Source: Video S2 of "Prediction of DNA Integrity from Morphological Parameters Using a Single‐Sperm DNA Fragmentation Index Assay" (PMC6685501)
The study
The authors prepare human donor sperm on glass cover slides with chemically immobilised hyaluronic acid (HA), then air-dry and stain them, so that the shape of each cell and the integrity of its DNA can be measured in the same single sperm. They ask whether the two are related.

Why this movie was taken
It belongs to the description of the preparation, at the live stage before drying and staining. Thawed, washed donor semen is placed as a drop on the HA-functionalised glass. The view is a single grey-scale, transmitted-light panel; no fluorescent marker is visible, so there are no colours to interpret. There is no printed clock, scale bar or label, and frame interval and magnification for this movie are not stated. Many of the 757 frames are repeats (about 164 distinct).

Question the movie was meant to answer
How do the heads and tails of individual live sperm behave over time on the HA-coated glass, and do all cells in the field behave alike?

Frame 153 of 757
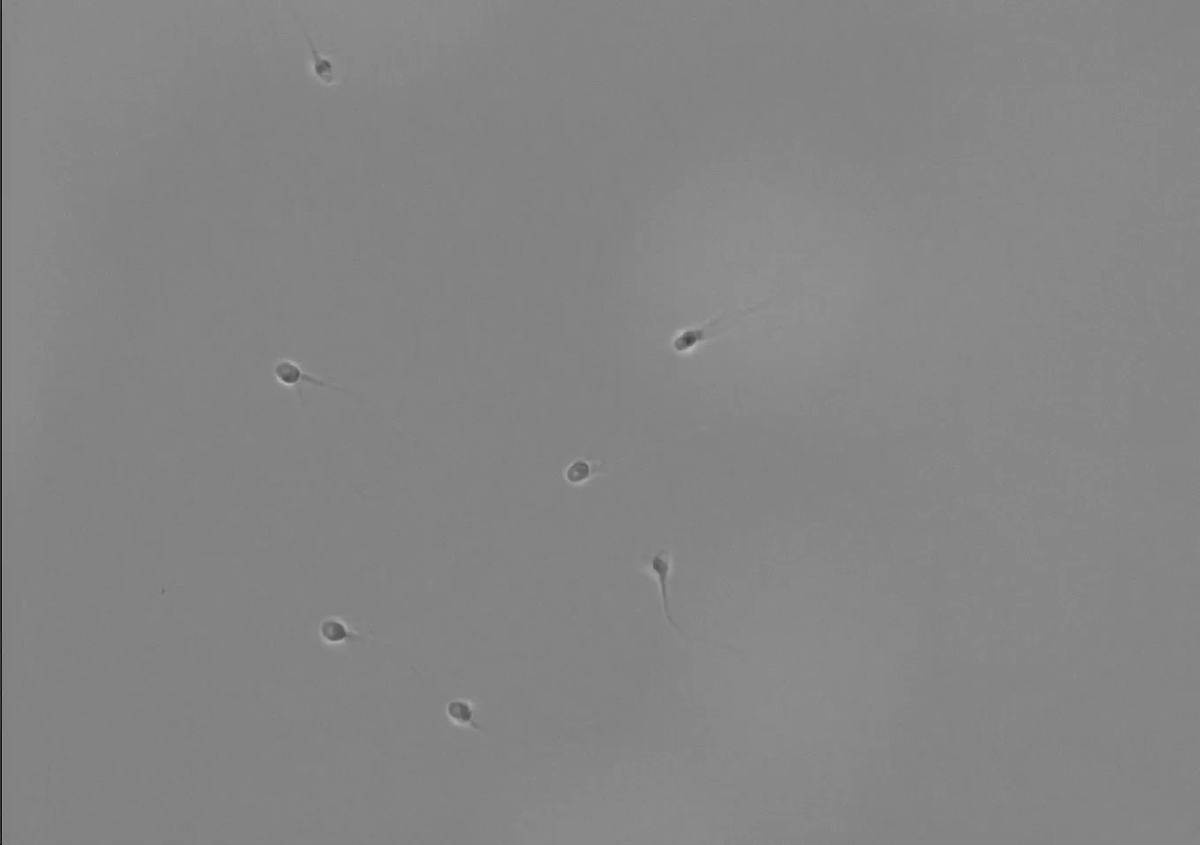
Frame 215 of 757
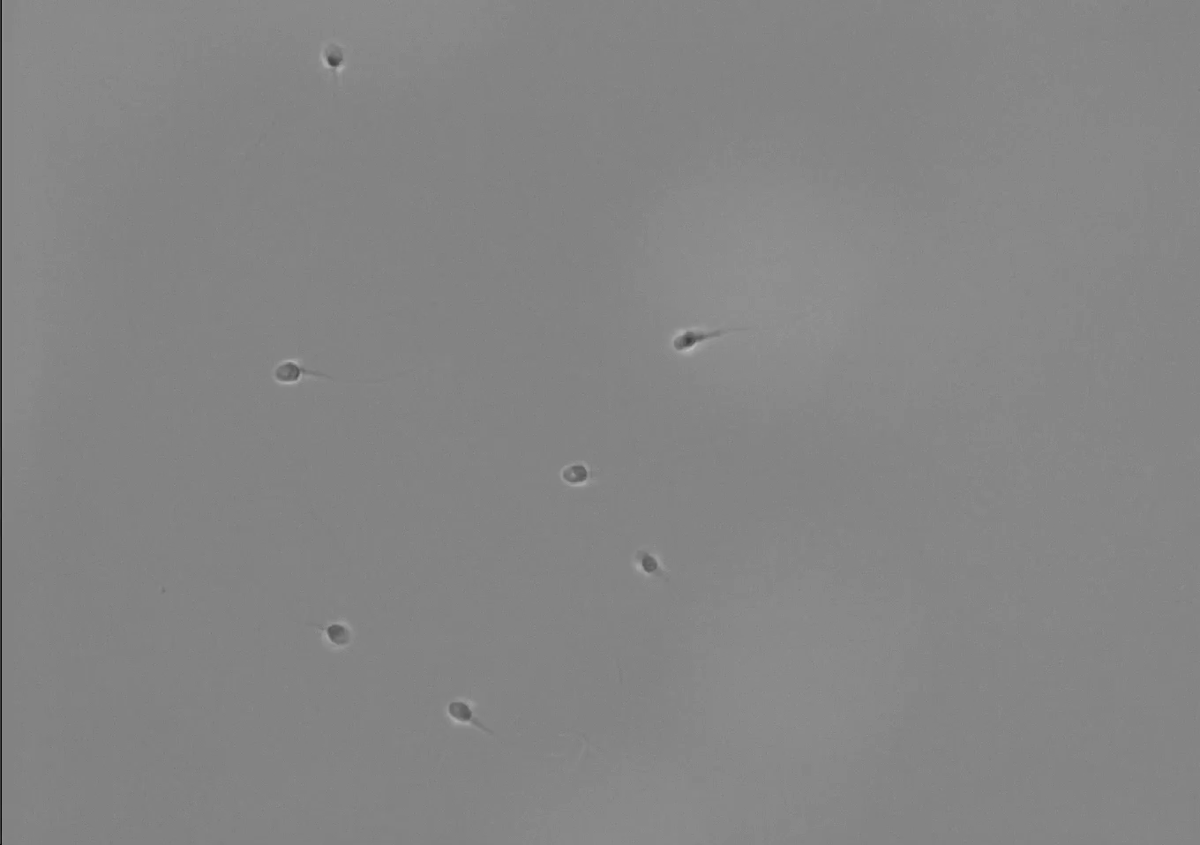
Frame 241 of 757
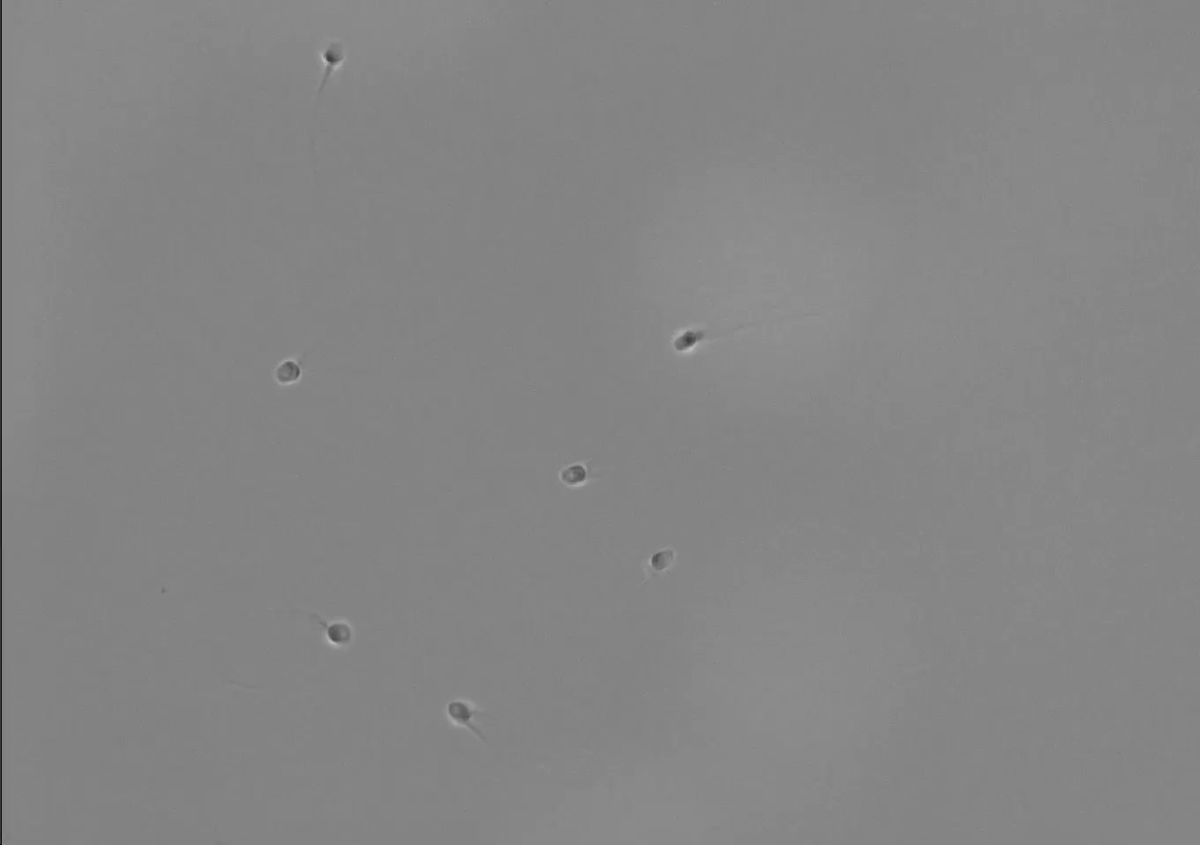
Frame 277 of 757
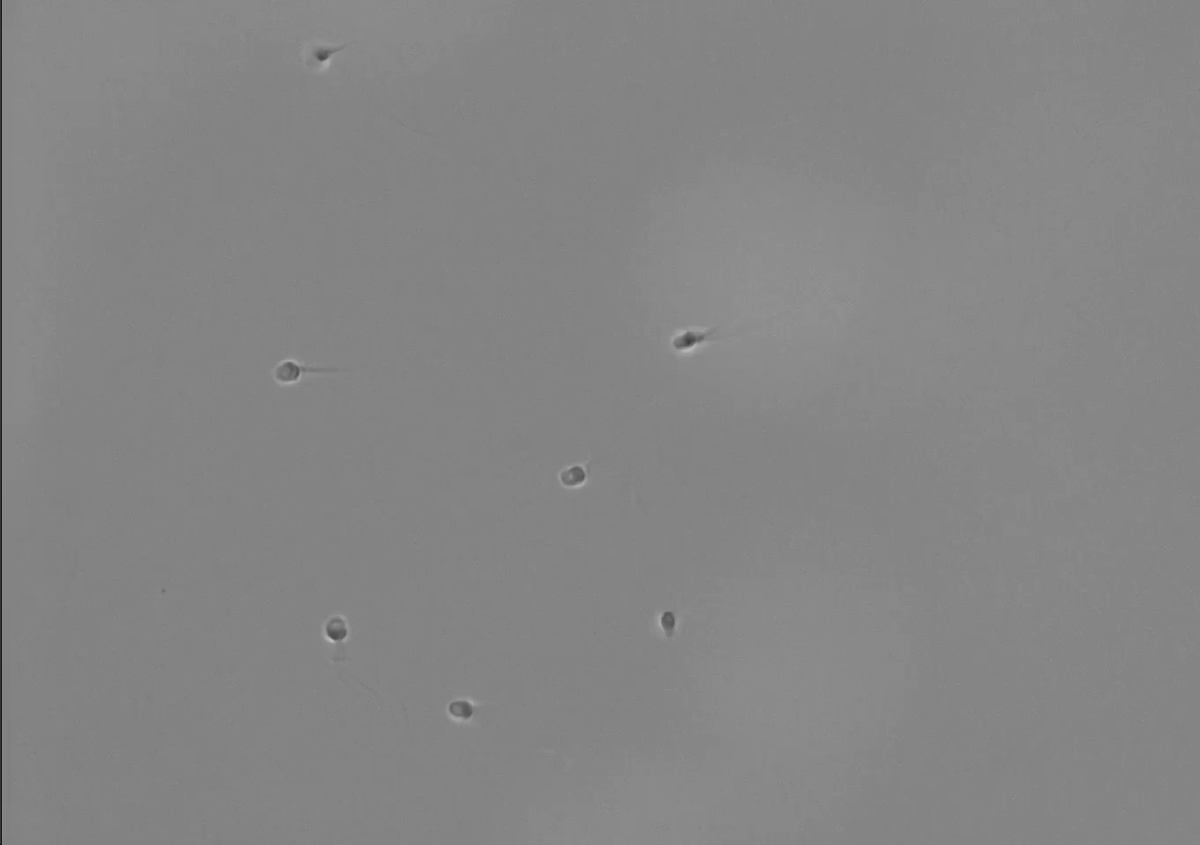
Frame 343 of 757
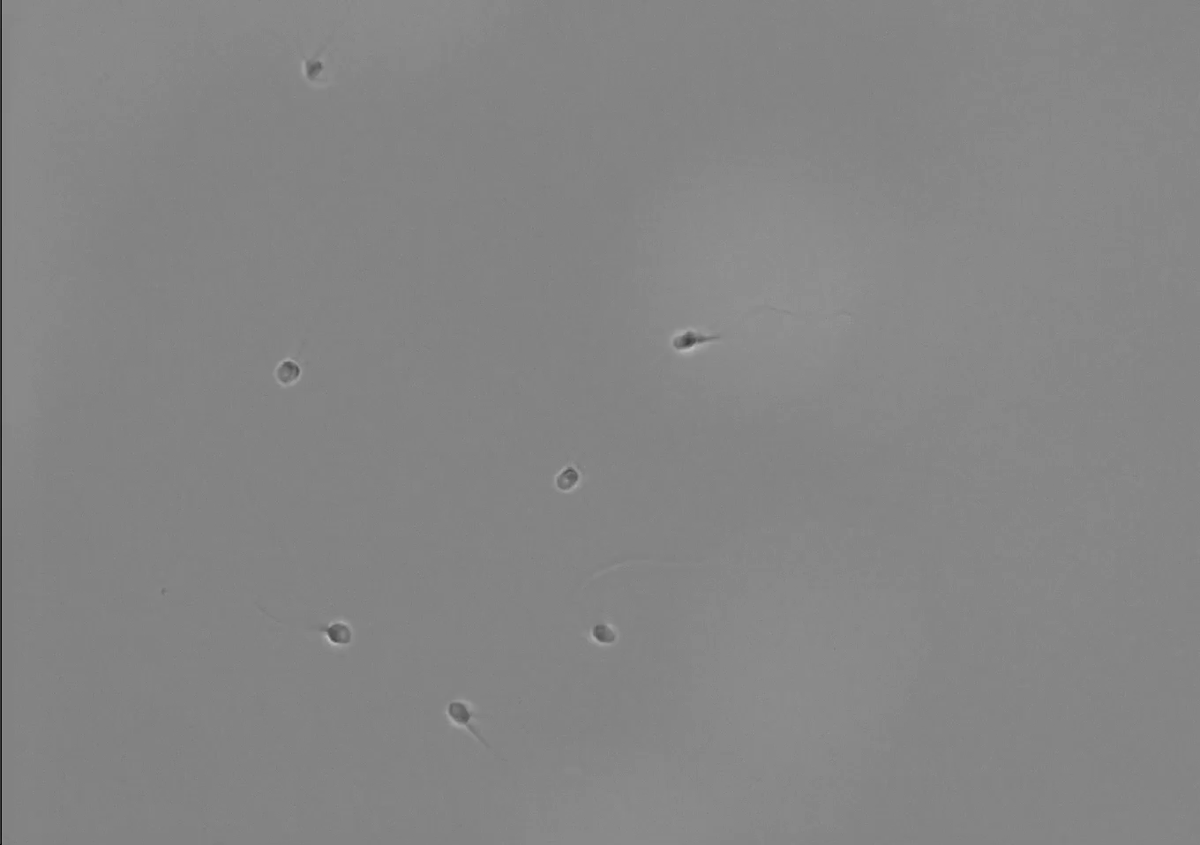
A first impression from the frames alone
The side to which this sperm's flagellum curls reverses once, around its detachment, and its turning sense probably reverses with it. Seen: traced from head to tip, the flagellum curls anticlockwise in every readable view before and during release (130, 153, 237, 259, 281). In the hook at 324 and in later readable views (427, 453, 496, 529, 625, 745) it curls clockwise. The earlier notes tied the reversed turning sense to a tail contrast change at 325-335, but the hook has already reversed by 324. Inference: the cell keeps one built-in beat asymmetry and turned over while loose, so its other face met the glass between 281 and 324. A curl acts like a rudder, so each curl predicts the turning sense reported for that period: clockwise before release, anticlockwise after. This would make turning sense a readout of which face is down, not of a change in dynein or calcium signalling. Weak point: the later tail is faint and often seen in two separated pieces.

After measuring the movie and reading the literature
Sperm lets go, re-sticks, curls opposite way
One human sperm stuck to coated glass turned clockwise with its tail curled to one side, came loose for a moment, re-attached, and from then on curled the other way and turned anticlockwise, perhaps because it had rolled onto its other face, which this movie cannot show.

The key test of the explanation, which face of the head is down, cannot be made in this movie. What can be tested is the behaviour, and it was seen in one cell during one release.

Human sperm lie with their heads stuck to hyaluronan-coated glass and their tails still beating. Of seven bound cells in the field, one crawls and pivots, comes loose, and sticks again nearby. The first reader claimed that its tail curls one way before and the other way after. That is correct. In views with hidden mirroring and order, every C-shaped tail up to frame 293 curled anticlockwise (12 of 12) and every one from frame 335 curled clockwise (19 of 19); one view was S-shaped. Blinding was partial, since I had seen ordinary sheets first. The switch happens while the cell is loose: frame 307 is anticlockwise, frame 325 is a clockwise hook.

Its turning reverses too. The direction of the tail gives about 2.9 degrees per frame clockwise in frames 187-295 and about 2.8 anticlockwise from 335 onward. A second measure, the neck angle, confirms the later sense but cannot resolve the earlier one. No neighbour reversed, so the movie was not flipped or spliced. The tail also goes from mostly dark to mostly bright, after the curl had changed.

The likeliest cause is that the cell has a built-in one-sided beat and rolled onto its other face while loose. This is inferred. In its favour, none of 14 steadily turning attached cells in the other movie reversed. Against a general rule: the top cell keeps turning anticlockwise while its readable bends change side, and both readable bends of the left cell have the wrong side; in the other movie 7 or 8 of 10 scorable cells obey the curl-to-turn rule, depending on the measure, which does not establish it. A changed beat or a new grip on the glass remains possible. No second readable release was found.

The source paper says only that bound heads lie flat with beating tails. Figures 1 and 2 and Figure S2 are still images. The mechanism is not new: in mouse sperm, whose hooked head reveals its face, a brief release lets a tethered cell roll over and reverse its spin, and the authors suggested that the human head hides similar changes of side. What is left as new is one human example on hyaluronan glass, read from the tail. It needs face-resolving imaging and more releases.

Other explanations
1. Change in beat asymmetry (calcium/dynein or second-harmonic phase) with the same face down, about 17%. For: tethered human sperm vary rotation speed through the second harmonic (PMC5680276); the top cell changes bend side without release or change of turning. Against: coincides with detachment; 0 of 14 attached turners in s001 reversed.
2. New attachment geometry (pivot or tail height), with contact setting the visible curl, about 14%. For: tail defocus changes. Against: curl flipped by 325, before the contrast.
3. Sampling artefact (aliasing, selective readability), about 4%. For: sparse, blended frames; neck angle fails to resolve the early sense. Against: 12:0 against 0:19 curl, azimuth fits.
4. Splice or mirroring, under 1%: neighbours continuous.

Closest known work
Nearest, opened: PMC4354980 (Babcock 2014), mouse. A tethered sperm spins anticlockwise on its right cheek, is briefly released, rolls to its left cheek and spins clockwise; orientation sets the side of the asymmetric beat and the direction. They suggest that the symmetrical human head hides similar changes of side. Left as new: one human cell, on HA glass, with the curl reversal traced in the tail; face not visible.
PMC5680276 (opened): human sperm rotate about a tethered head, set by the second harmonic; the passages read describe no release-and-flip.
PMC10729817 (opened): 2D microscopy cannot tell human head rotation direction; free human sperm roll in one sense.
PMC8249298 (abstract only): asymmetric planar beat gives circular paths.
PMC4448887 (abstract only): adhered human sperm, hyperactivation.
PMC4703022: human beat asymmetry and bimodal rheotaxis, known by title only; not available.

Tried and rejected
First blinded sheet lost the head after 259; reseeded. First contrast view saturated. Neck-angle turning was noisy, because the neck swings widely within a beat; fitted, it resolves only the later sense. Blinded scoring of other cells: too few bends in the left cell (2, both anticlockwise although it turns anticlockwise, so against the rule), none usable in the central cell, mixed signs in the top cell. s001 curl-turn test: 7 of 10, then 8 of 10 after a better turning measure changed one cell's sign; the curl scores there were by eye with turning visible in the same strips, so not independent, and 5 more cells were unscored. Background registration on pivoting cells was uninformative. A check failed on a code error and was rerun as a check.

